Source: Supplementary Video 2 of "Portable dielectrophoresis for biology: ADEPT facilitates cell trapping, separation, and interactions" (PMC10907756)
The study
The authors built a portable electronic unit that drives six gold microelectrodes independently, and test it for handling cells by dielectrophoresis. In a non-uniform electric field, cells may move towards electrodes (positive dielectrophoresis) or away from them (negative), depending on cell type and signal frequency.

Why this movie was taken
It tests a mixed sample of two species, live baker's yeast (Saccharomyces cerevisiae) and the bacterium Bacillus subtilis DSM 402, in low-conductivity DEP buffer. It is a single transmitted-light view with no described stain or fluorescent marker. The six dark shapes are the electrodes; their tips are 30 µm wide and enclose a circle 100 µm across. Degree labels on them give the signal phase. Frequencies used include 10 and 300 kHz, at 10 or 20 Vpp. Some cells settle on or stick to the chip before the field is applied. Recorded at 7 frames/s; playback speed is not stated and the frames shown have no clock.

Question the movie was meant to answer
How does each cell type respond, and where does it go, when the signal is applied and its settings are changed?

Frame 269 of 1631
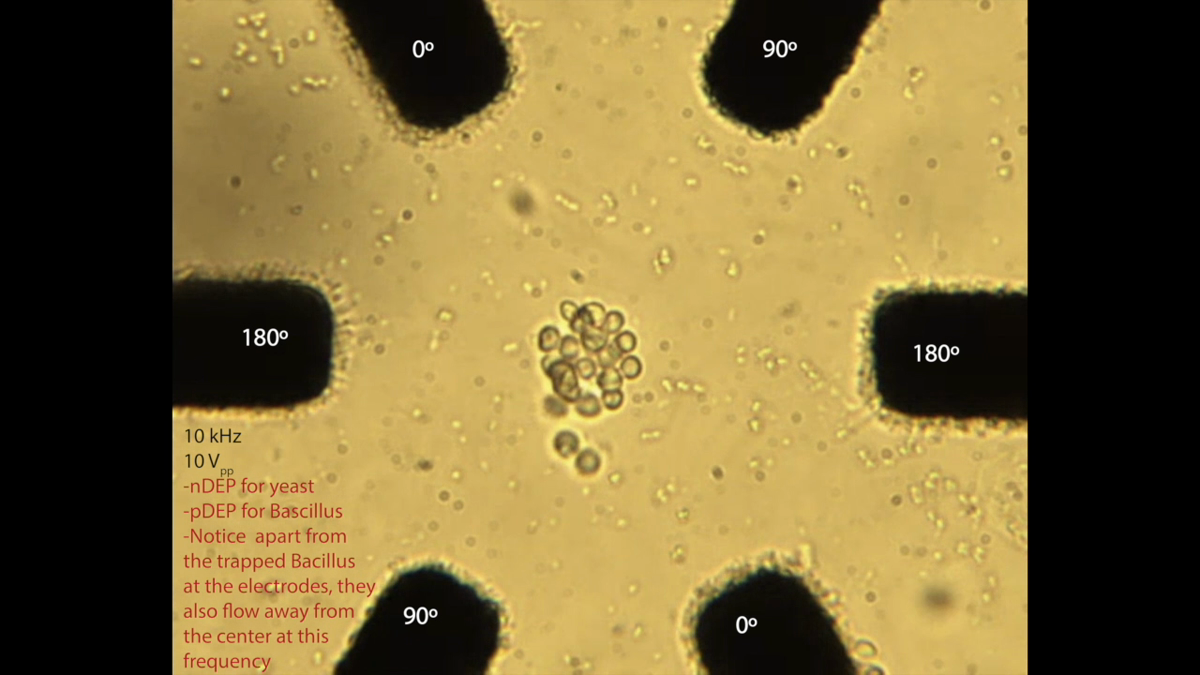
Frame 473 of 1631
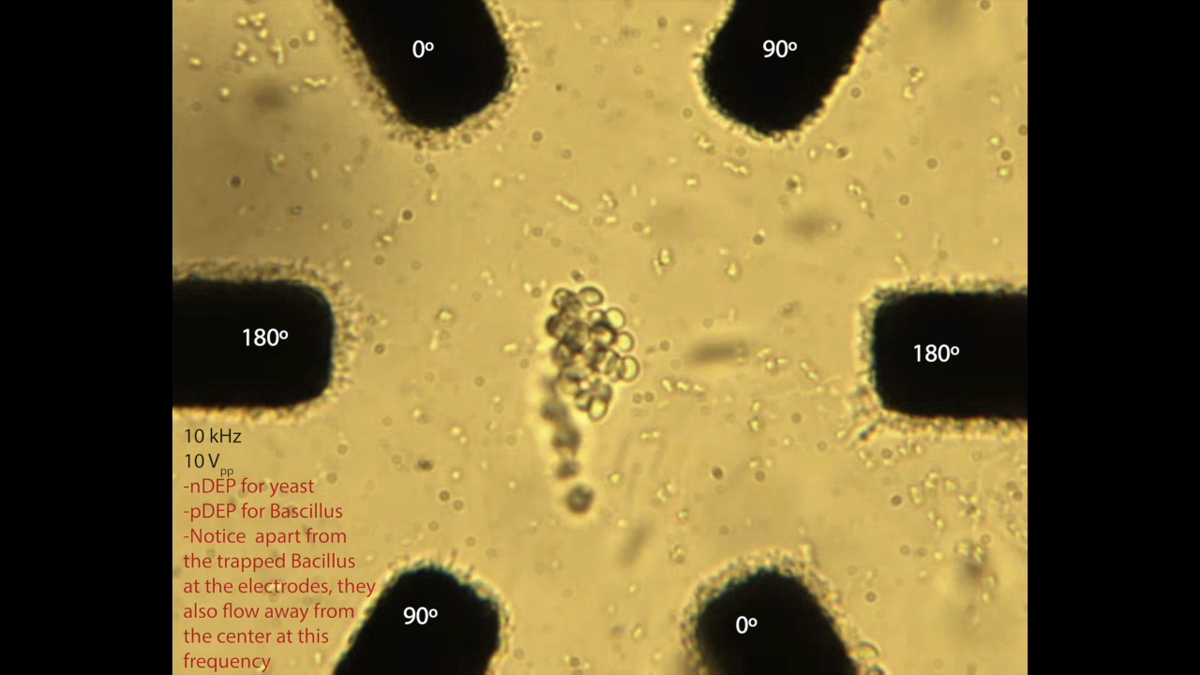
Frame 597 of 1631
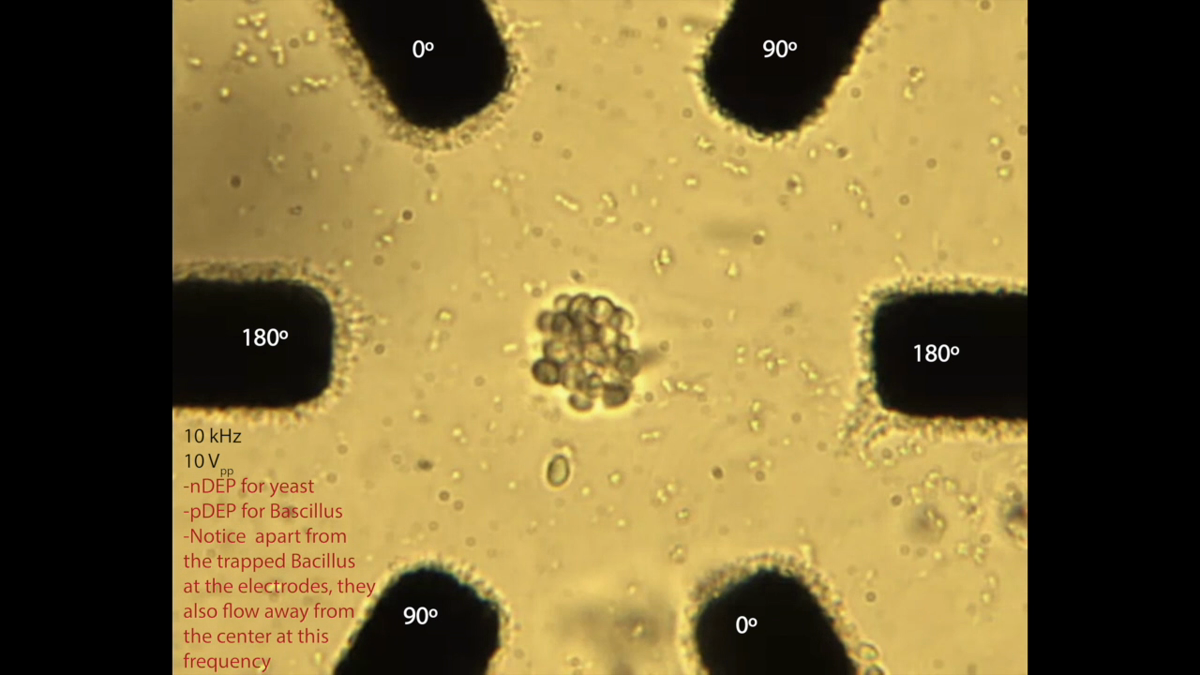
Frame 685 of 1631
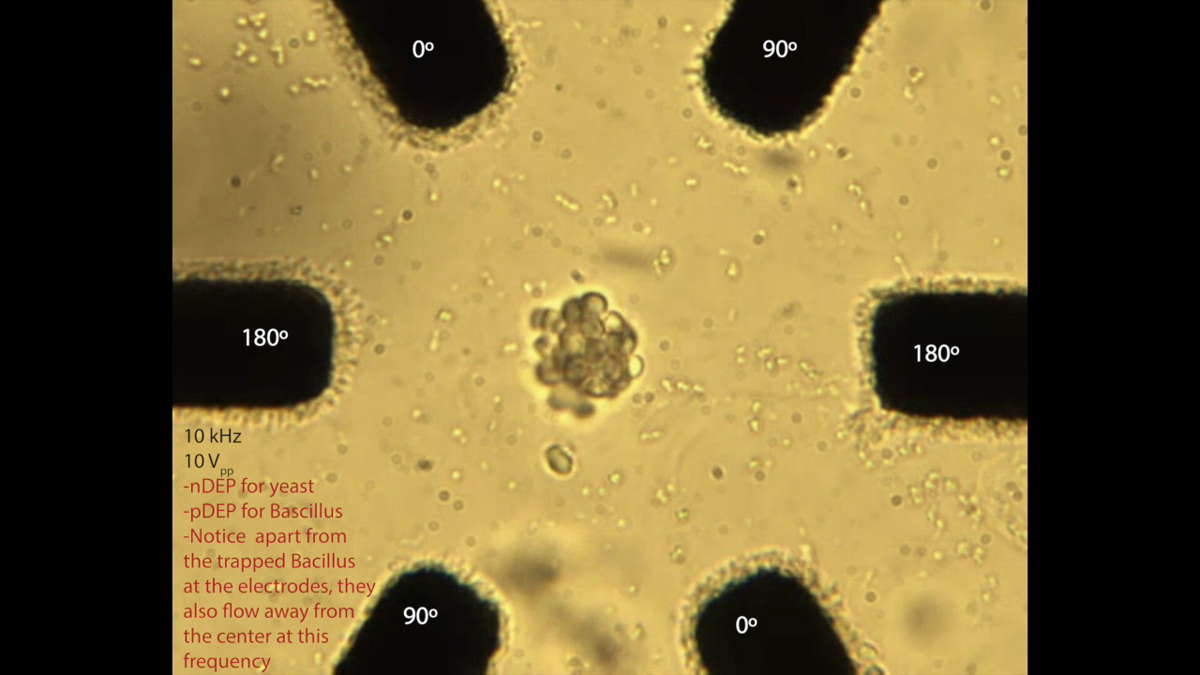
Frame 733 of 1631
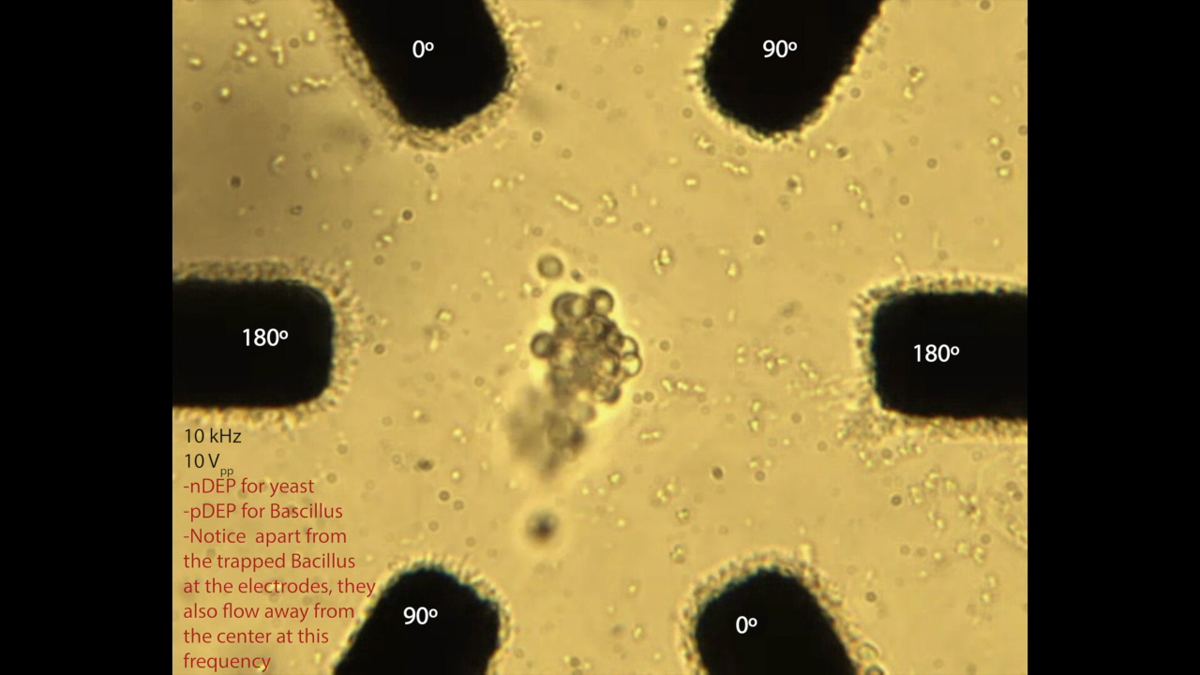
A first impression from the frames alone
Fringe grows most beside the gaps where neighbouring electrodes are labelled in antiphase. Seen: at 10 kHz the fringe thickens unevenly. It is clearest at the right electrode's lower corner, as a discrete granular patch beside the gap, and at the upper-left tip. By the labels, only two neighbouring pairs differ by 180° (right/lower-right and left/upper-left); the other four pairs differ by 90°. Established: antiphase neighbours have a voltage difference of 2V against about 1.4V, so field squared across the gap is roughly doubled. Inference: the bacteria may be mapping the real phase pattern. That would support the three-phase labels here over a two-phase pattern and would give the field a rotating component. Caution: that lower-right area already held many settled rods before the field, and the two partner faces (upper corner of the left electrode, right flank of the lower-right electrode) are not clearly thicker in these sheets.

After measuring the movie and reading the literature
Uneven bacterial fringes hint at the electrode phases
In one recording, trapped bacteria formed the thinnest fringes on the two of six electrodes labelled 90°, which fits the phases given in the paper's text and this movie, but not the different labels on the published figure and revised video of the same recording.

The decisive test, permuting the phases with Bacillus, was not filmed, and the reader's specific claim is weak. Antiphase faces outgrew the opposite face of the same electrode in 2 of 4 cases at 10 kHz, and paired intervals overlap on all four electrodes.

The fringe is nevertheless uneven, mainly between whole electrodes. At frames 860-900 and at 300 kHz it is thinnest on the two of six electrodes labelled 90° (0.88 and 0.96 against 1.60-3.00 at 10 kHz). A field model explains why: with 0/90/180 repeated, those electrodes lie nearest the mean potential and have about half the average squared field. Antiphase faces exceed the other flanks by only about 30%.

This matters because the paper's records disagree. Its text and this movie give 0/90/180/0/90/180. Fig. 4g-i and MOESM3 show the same recording, turned by 180°, labelled 180/0/180/180/0/180. Those labels predict the thickest fringe where it is thinnest. Fringe correlates with the first model (rho 0.71-0.75) and against the second (-0.68 to -0.73), and the signs survive correction for settled-rod density or for the fringe present at the start.

The yeast give weaker support. At 300 kHz and 10 Vpp the cluster turns counterclockwise in 59 of 59 steps, and a 0/180 pattern has no rotating field in the model. But two other yeast movies labelled 0/90/180 at 200 kHz show no steady turning, and turning nearly stops at late 10 kHz here. So absence of turning does not exclude three phases, and its presence is not a validated marker of them.

More evidence against: the final pattern is already visible before the labelled signal (rho 0.84-0.91); rod density still correlates with fringe when the field model is held constant (0.54, 0.67); 10 kHz growth in the dark-area measure does not follow the field model; with six electrodes, this pair being lowest has a 1-in-15 chance; and in MOESM4 live yeast piled beside a gap labelled in phase. Fig. S6 and S7 images could not be opened.

Seen: a thin pair, one-way turning, and conflicting labels on one recording. Inferred: the field caused the thin pair, and the figure is mislabelled. The physics is known; what is left is a check on the published record. Three-phase drive is about 75% likely, field as main cause about 55%, and the antiphase-gap rule about 25%.

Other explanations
1. Local supply of bacteria or settled rods (about 30% as main cause). For: rod density predicts fringe (0.70-0.78), is highest at the R lower and LR right faces (0.166, 0.147) and low on UR/LL (0.069-0.087); with the field model held constant rods still correlate, +0.54 and +0.67. 10 kHz growth in the dark-area measure does not follow the field model (rho -0.06, against +0.24 for the rival labels). Against: the rod measure includes fringe texture.
2. Pattern inherited from earlier exposure. For: fringe is present in frame 1 and already has the final pattern. An earlier run with the same phases would leave the main reading intact; other causes would not. Not testable here.
3. Electrode surface or channel amplitude differences. One chip; cannot be excluded.
4. AC electro-osmosis at 10 kHz. Not separated from pDEP.
5. Piles mark proximity and not field. For: in MOESM4 at 4 MHz live yeast pile on the UR face towards R while both are labelled 180°.
6. Turning from mutual torque, streaming or crowding. For: no steady turning in 2 of 2 other movies labelled 0/90/180 (200 kHz), and none at late 10 kHz here under the same labels; slow counterclockwise turning at early 10 kHz. Against: electrorotation depends on frequency and cell state, and the one-way sense here is unbroken. About 25%.

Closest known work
PMC10907756 (source, opened): same recording, pooled bacterial area and phase-controlled trap position; it does not compare electrodes or faces, and its labels conflict. PMC10673075 (nearest other paper opened, passages only): calculates fields and trajectories in a four-electrode chamber under different drive patterns; same principle that the drive pattern sets where objects collect; differs in being 2D calculation with four electrodes and no bacteria. Abstract only: PMC13077101 (electrode geometry and field-squared gradient set pDEP trapping), PMC7143223 (four-phase signal rotates cells, two-phase confines them). Left as new: using per-electrode fringe to choose between two conflicting phase labels, in one recording. Searches in checks found no such use.

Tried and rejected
Antiphase-gap rule: 2 of 4 faces in growth, intervals overlapping on 4 of 4 electrodes. Early growth (55-110 to 250-290) favoured 4 of 4 antiphase faces (+0.54 to +1.26) but did not last to 860-900, and clearing yeast affects that window. 
Rotation as a general marker of three-phase drive: rejected, absent in 2 of 2 other movies labelled three-phase. The first tracker recovered 7.5° of a 10° synthetic turn; the second recovered 8° of 8° in every window. At 300 kHz, 20 Vpp the cluster moves too fast to follow (3-4 of 9 steps usable). 
MOESM3 as a replicate: rejected, same recording (best frame correlations 0.67-0.77 against medians of 0.03-0.08). 
Growth from frames 1-46: unreliable, passing yeast inflate the baseline; dark-area growth at 55-110 even runs against the field model (-0.66). Face-level p values: not used. First rotation script returned nothing.

